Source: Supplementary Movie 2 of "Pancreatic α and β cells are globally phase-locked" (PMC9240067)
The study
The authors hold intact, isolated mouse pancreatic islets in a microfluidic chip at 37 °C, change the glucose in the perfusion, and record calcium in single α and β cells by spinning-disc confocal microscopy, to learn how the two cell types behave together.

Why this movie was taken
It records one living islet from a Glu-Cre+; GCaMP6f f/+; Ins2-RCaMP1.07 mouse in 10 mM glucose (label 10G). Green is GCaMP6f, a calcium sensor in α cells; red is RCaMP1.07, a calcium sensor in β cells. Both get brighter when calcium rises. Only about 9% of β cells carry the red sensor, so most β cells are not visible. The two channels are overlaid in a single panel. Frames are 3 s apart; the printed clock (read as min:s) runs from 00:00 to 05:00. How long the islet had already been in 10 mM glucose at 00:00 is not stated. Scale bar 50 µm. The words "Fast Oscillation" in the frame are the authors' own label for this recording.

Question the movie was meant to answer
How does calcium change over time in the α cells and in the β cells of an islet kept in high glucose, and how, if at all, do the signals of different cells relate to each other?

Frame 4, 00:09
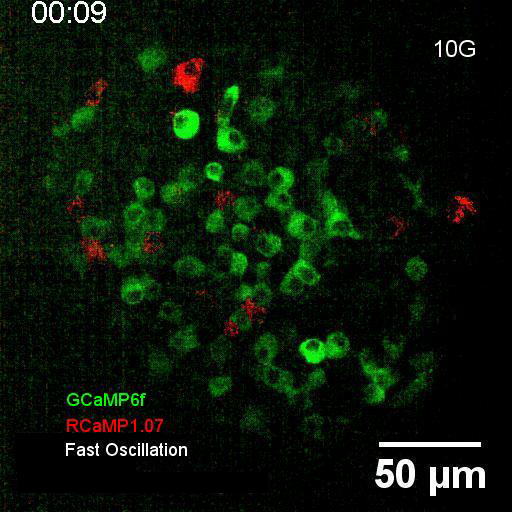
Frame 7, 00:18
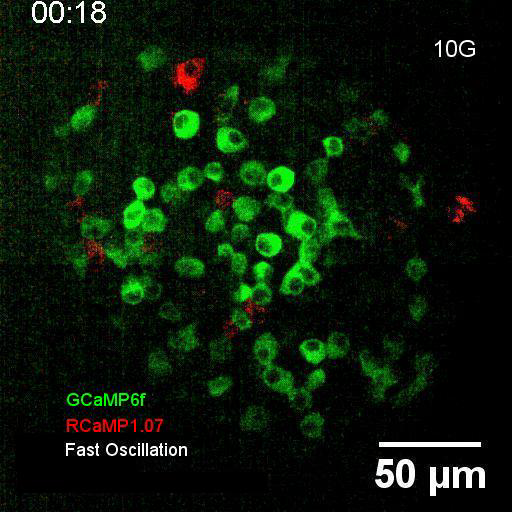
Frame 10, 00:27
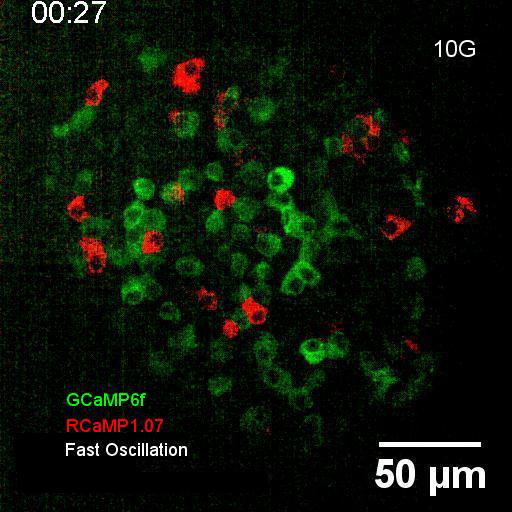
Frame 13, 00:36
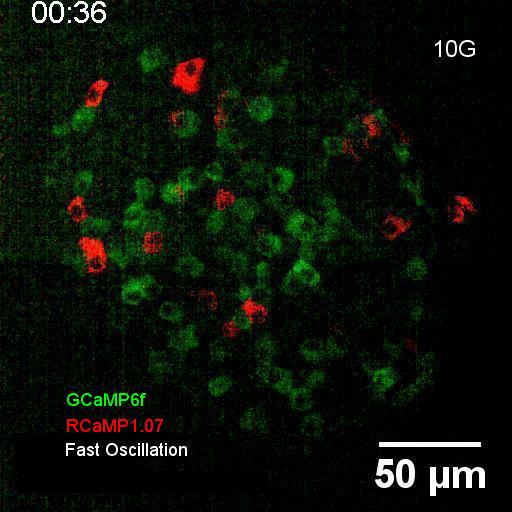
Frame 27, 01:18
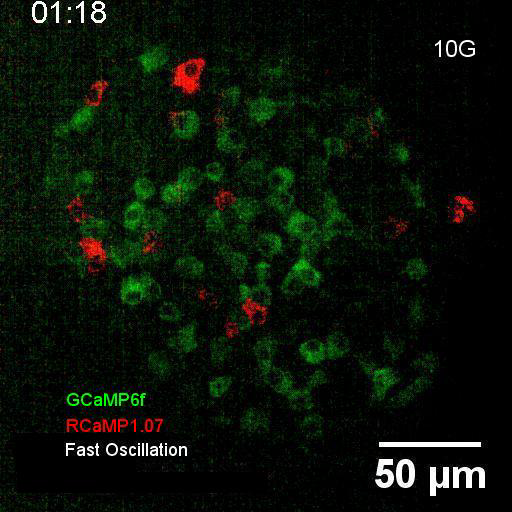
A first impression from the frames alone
Α cells keep a reproducible firing order inside each burst. Seen: the small ring-shaped cell is bright early (00:09, 01:24, 02:06, 04:00, 04:33) and dimmer one or a few frames later. The large upper-right core cell is only moderate in those early frames and brighter later (00:15, 01:33, 02:15, 04:06, 04:42). A small rim cell is also late (01:33, 02:15, 04:06). The notes stress individual timing, but this timing looks repeatable rather than random. Inference: each cell may have a stable threshold or local inhibitor exposure, so one shared ramp of disinhibition is read out as a fixed sequence, which would spread glucagon release over about 10 s.

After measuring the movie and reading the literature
Glucagon cells tend to fire in repeating order
In two of three mouse islets kept in high glucose, the glucagon-making α cells switched on a few seconds apart in each calcium burst, and many kept their early or late place from burst to burst.

The limits come first. This movie cannot show why α cells fire in an order, because δ cells and most β cells are invisible, nothing is blocked and glucagon is not measured. The order is not rigid: 61% of cell pairs swap at least once in eight bursts, only 18 of 47 cells are always on the same side of the median, and the islet with mixed oscillations shows no clear order.

Within those limits the reader was right. After each β pulse the α cells rise over about 6 s, about 10 s counting the extremes. Timing of 48 cells in eight bursts gives a concordance of 0.68, against at most 0.22 after shuffling. Odd and even bursts agree in mean order (rho 0.94), and 39% of pairs never swap, against 0.8% by chance. The reader's ring, core and rim cells keep their order in 8 of 8 bursts.

Saturation was the serious rival, since clipping alone can raise concordance to about 0.43. The 30 unsaturated cells still reach 0.65, and removing close regions leaves 0.70.

The order lasts. This movie is a stretch of Movie 1, whose later parts correlate with it at 0.71-0.75; the first minutes of oscillation correlate at only 0.45, perhaps partly because decoding was coarser relative to a shorter period. A second, slow islet shows the same: W 0.79 in 30 cells, 0.81 in 12 unsaturated ones.

Position gives different answers. In the fast islet there is no plane and no likeness between neighbours. In the slow islet position explains 41% of the mean order, yet concordance stays at 0.76 once the plane is removed. Brightness, labelled β distance and low-glucose event rate do not predict rank. A stable threshold or inhibitor exposure, read out by a common release from inhibition, fits and agrees with known α recovery after β stimulation, but is inference. Differences in calcium kinetics remain possible.

The authors partly have this. They report repeated activation of untyped cells between glucose rounds and plot a repeating slant of α cells in the slow islet. Figures 2 and 5 add no order among α cells. Stable phase order is studied in β cells. What is left is a burst-by-burst, α-specific measurement: a real but modest new case of a known kind.

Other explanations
1. Saturation or brightness artefact, about 3%: clipping can give W 0.43, but unsaturated cells keep 0.65 (30 cells, Movie 2) and 0.81 (12 cells, Movie 3).
2. Noise, sampling, viewer selection or overlapping regions, below 1%: same-template max 0.18; close regions removed, 0.70.
3. Spatial wave or diffusion gradient as the main cause: about 10% for Movie 2 (R2 0.02; quadratic 0.20, not tested against shuffling). In Movie 3 position explains 41% of the mean order (p 0.0007), but W is 0.76 after removing the plane, so it contributes there without being the whole.
4. Different calcium or sensor kinetics rather than onset, about 15%: order holds at 30, 50, 70% rise and peak but 3 s frames cannot exclude it for small lags; rank relates weakly to duration (-0.34, p 0.019).
5. Each α cell follows unseen local β or δ cells with their own stable order, about 30%, a version of the broad explanation; not testable with sparse labels.

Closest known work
Nearest opened: PMC9240067 (source). Same islet and data; reproducible activation of untyped cells between rounds (Fig. 1d,e) and recurring α slant plotted in Fig. 3f. Left as new: a per-cell, burst-by-burst test restricted to α cells, its persistence, and its scattered layout in one islet.
PMC11820133 (opened at passages): β-cell phase order across oscillations, about 60% retention of early cells, wave axis often rotates, wave more consistent by cell than by region. Same question, different, gap-junction coupled cells.
PMC5767697 (opened at passages): β stimulation suppresses α cells after ~10 s, recovery 15-20 s, via δ cells; passages read give no order among α cells.
Not opened, abstract only: PMC9506623 (β first responders); PMC7322681 (α-cell GCaMP3 and somatostatin).

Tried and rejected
Rank against amplitude, resting GCaMP6f, x, y, radius, saturation: no clear relation. Distance to labelled β cells, planar trend, neighbour likeness in Movie 2: none. Low-glucose event rate and first response to 10 mM: no firm relation; three weak uncorrected correlations plus one with duration, not relied on. Saturation-only and shared-waveform explanations rejected. Movie 4 not counted as a repeat. A strictly fixed sequence rejected. Cannot be run: δ-cell contact, receptor block, glucagon release. Seven literature searches gave no paper on α-cell firing order in titles or openings; that covers open papers' titles and abstracts only.

